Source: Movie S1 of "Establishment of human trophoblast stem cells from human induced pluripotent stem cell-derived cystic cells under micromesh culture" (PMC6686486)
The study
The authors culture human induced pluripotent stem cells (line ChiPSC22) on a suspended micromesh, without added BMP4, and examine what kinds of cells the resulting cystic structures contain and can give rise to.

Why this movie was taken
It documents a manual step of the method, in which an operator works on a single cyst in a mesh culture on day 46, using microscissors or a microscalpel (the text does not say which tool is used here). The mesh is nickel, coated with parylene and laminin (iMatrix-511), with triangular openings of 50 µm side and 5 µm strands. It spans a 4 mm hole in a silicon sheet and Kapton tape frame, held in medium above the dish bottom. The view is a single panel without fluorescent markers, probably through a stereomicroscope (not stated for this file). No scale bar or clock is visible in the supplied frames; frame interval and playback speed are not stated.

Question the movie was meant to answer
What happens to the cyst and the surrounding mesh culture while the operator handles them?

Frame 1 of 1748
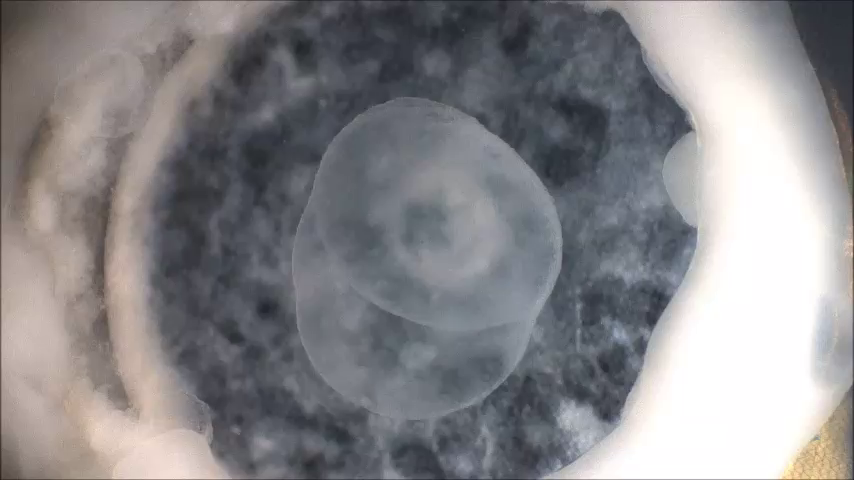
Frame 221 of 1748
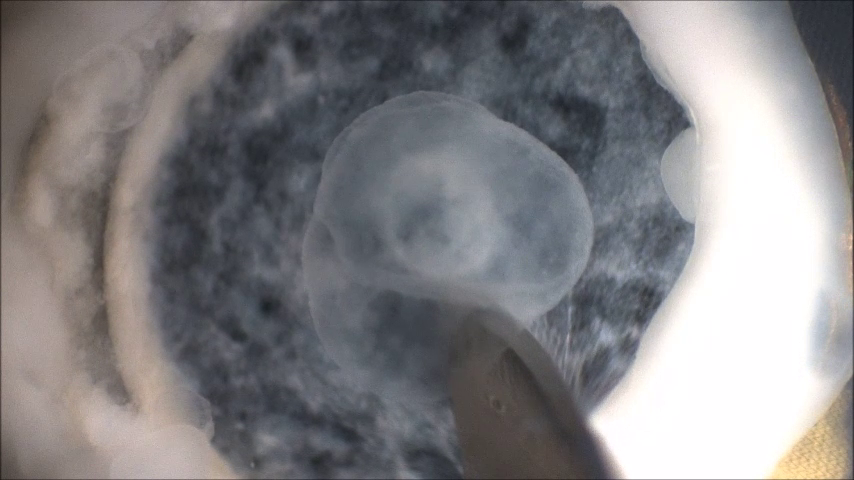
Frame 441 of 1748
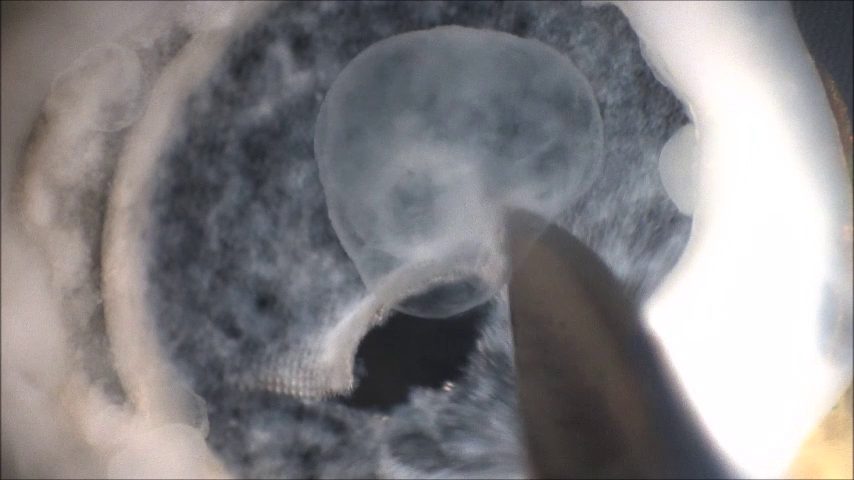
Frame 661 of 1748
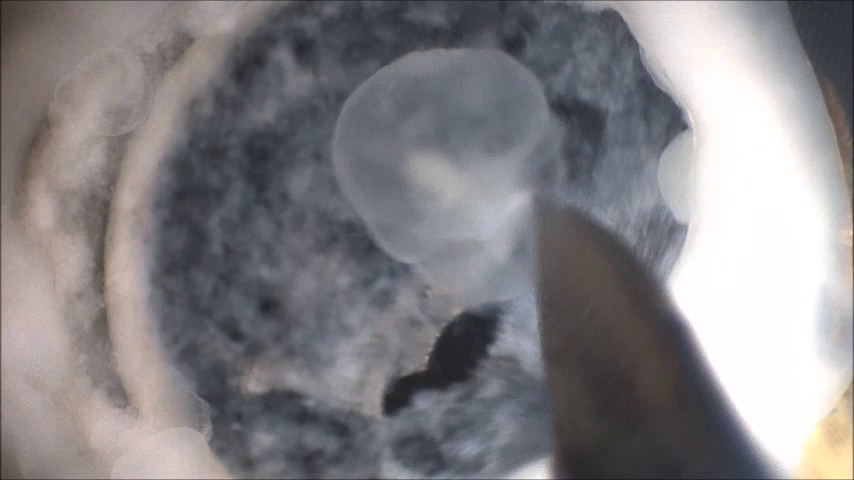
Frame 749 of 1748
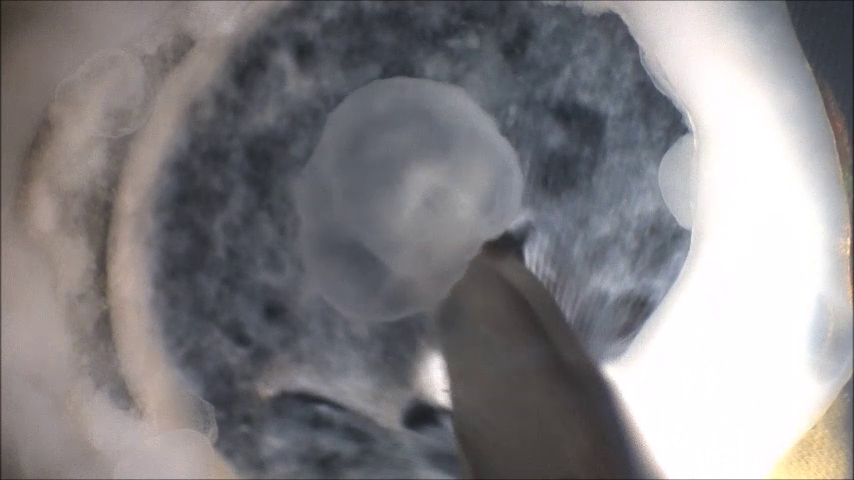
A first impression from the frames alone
A ring-shaped thick pole with a darker centre exists before any cutting and may be the same structure as the later pit. Seen: a pale ring with a dark centre lies in the cyst at frame 1, before the tool arrives. A dark slit within pale tissue appears at 549-598, and a dark pit in a bright base at 1357-1549. Inference: if these are one structure, the pit was not made by the blade; it could be a neck, a pore between lumen and the mesh side, or a puckered plaque. One thick pole on an otherwise thin shell would give the sac an axis and offer a natural leak path. Folded tissue or uneven lighting could mimic it, and the continuity is inferred through large rotations.

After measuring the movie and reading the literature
Cyst's cloudy ring is probably its attachment base
In the one cyst filmed, a cloudy ring seen before any cutting moves with the mesh rather than with the free cyst wall, so it is probably the foot by which the cyst is attached; whether the pit seen after removal is the same spot could not be followed.

One cyst in one movie is all there is, and the test that the main claim needs came out negative: the ring could not be followed without a break into the later pit.

A trophoblast-like cyst growing on a suspended mesh looks like a thin clear balloon. The first reader saw a pale ring with a dark centre before the tool arrived and asked whether it is the pitted base seen after excision.

The early ring is real in this cyst. Its rim is about 28 grey levels above its centre, though lopsided like a crescent, and it precedes the first opening in the mesh near frames 268-280. The automatic profile was weak at two of five frames (151, 220). During frames 1-277 the ring followed the mesh to 2.9 px rms while the cyst's outlines shifted 12-28 px; the top outline also partly follows the mesh, and two edge matches are poor. After the cut the ring leaves the distant mesh patches by up to about 20 px, as expected if the local mesh lifts, but not proof. Together with the tool passing in front of it, this places the ring on the mesh side, at or next to the attachment. It does not separate a foot of the cyst from thick tissue in the sheet.

The link to the pit is weak. Flow is clean in displayed frames up to 442, except 298, and fails from about 472. A slit under a pale cap emerges at 508-511, by eye the same place. Later there are two dark spots and larger dark windows. The final pit appears at 1354, at or beside the corner last tied to the cut mesh. It may be the foot, or a tear or pucker made there on release.

No opening is shown: in 7 of 7 frames the pit is brighter than the empty hole (67-107 against 37-46), and the pre-cut centre is no darker than thin shell. Neither result excludes a narrow channel.

The source text read does not describe ring or pit, but Fig. 2c pictures another day-46 cyst with a clear shell, thick base and stalk. Domes from a mesh-supported sheet and cysts with thick and thin poles are known.

Verdict: ring confirmed, probably the ordinary attachment foot; identity with the pit unproven; a pore unsupported. Thickness, layers, cause and cell type are untested. Sections or dye filling of untouched cysts would settle them.

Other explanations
1) The late pit is a tear or pucker from cutting, not the original centre. For: blade and traction act there; ragged rim and drawn-out corner at 1471-1594; first seen just after release. Against: dark area with pale rim existed before cutting and again at 511-610. About 50%; compatible with the ring being the foot.
2) The ring is thickening or mottling of the sheet under the cyst, not part of the cyst. For: moves with the mesh, which is mottled. Against: departs from mesh patches after the cut; pale tissue travels with the cyst at 511-622, though identity across 484-505 is by eye. About 15%.
3) Through-view or lighting effect: a clear sac can show a dark window with pale rim, as at 985-1250. Against for the first ring: it stays with the mesh while the cyst changes shape. About 5% for the ring, but a real doubt for linking later dark spots.
4) Natural open neck or pore. For: dark centre in pale rim; stalk in Fig. 2c could be hollow. Against: 7 of 7 pit frames brighter than the empty hole; pre-cut centre no darker than thin shell. Neither excludes a channel with tissue behind it. About 10%.
5) Inner-cell-mass-like pole: no marker data, under 5%.
Rivals 1 and 4 concern the pit, 2, 3 and 5 the ring, so the figures need not sum to 100.

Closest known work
Nearest, opened: PMC6686486. Same system; Fig. 2c pictures a thick stalked base on a thin cyst. Different: it does not discuss or section the base, or show the pre-cut ring. What is left as new is only that, in 1 cyst, a pale crescent with a darker centre is visible before cutting and moves with the mesh.
PMC6481735 (opened, passages): mouse ES cells on suspended mesh form sheets, then hollow thin-walled domes, mostly on the lower side; differs in species, fate and size (200-400 um); no ring or pit in passages read.
PMC5547056 (opened, passages): human PSC cysts with squamous and columnar poles, shown by staining; 3D gel, day 5.
PMC8787386 (opened, passages): human trophoblast-like cavities with continuous ZO-1; no attachment pole in passages read.
PMC10690596 (abstract only): fluid-filled epithelial domes from a monolayer.
The earlier human micromesh cyst paper (ref. 19, Okeyo) did not turn up in searches and was not read.

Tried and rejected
Tracking the ring into the pit by optical flow: failed from about 472 as the tool covers it. Calling the pit open because it is dark: rejected, 67-107 against 37-46 for the real hole; the first version picked points outside the cyst in several frames and was redone. In a check the box for frame 622 missed the pit and is not used. Slit at 508-511 as a new fold on the other side of the pale band: undecided. Focus depth was judged by eye only. No scale bar, so no micrometre sizes claimed.

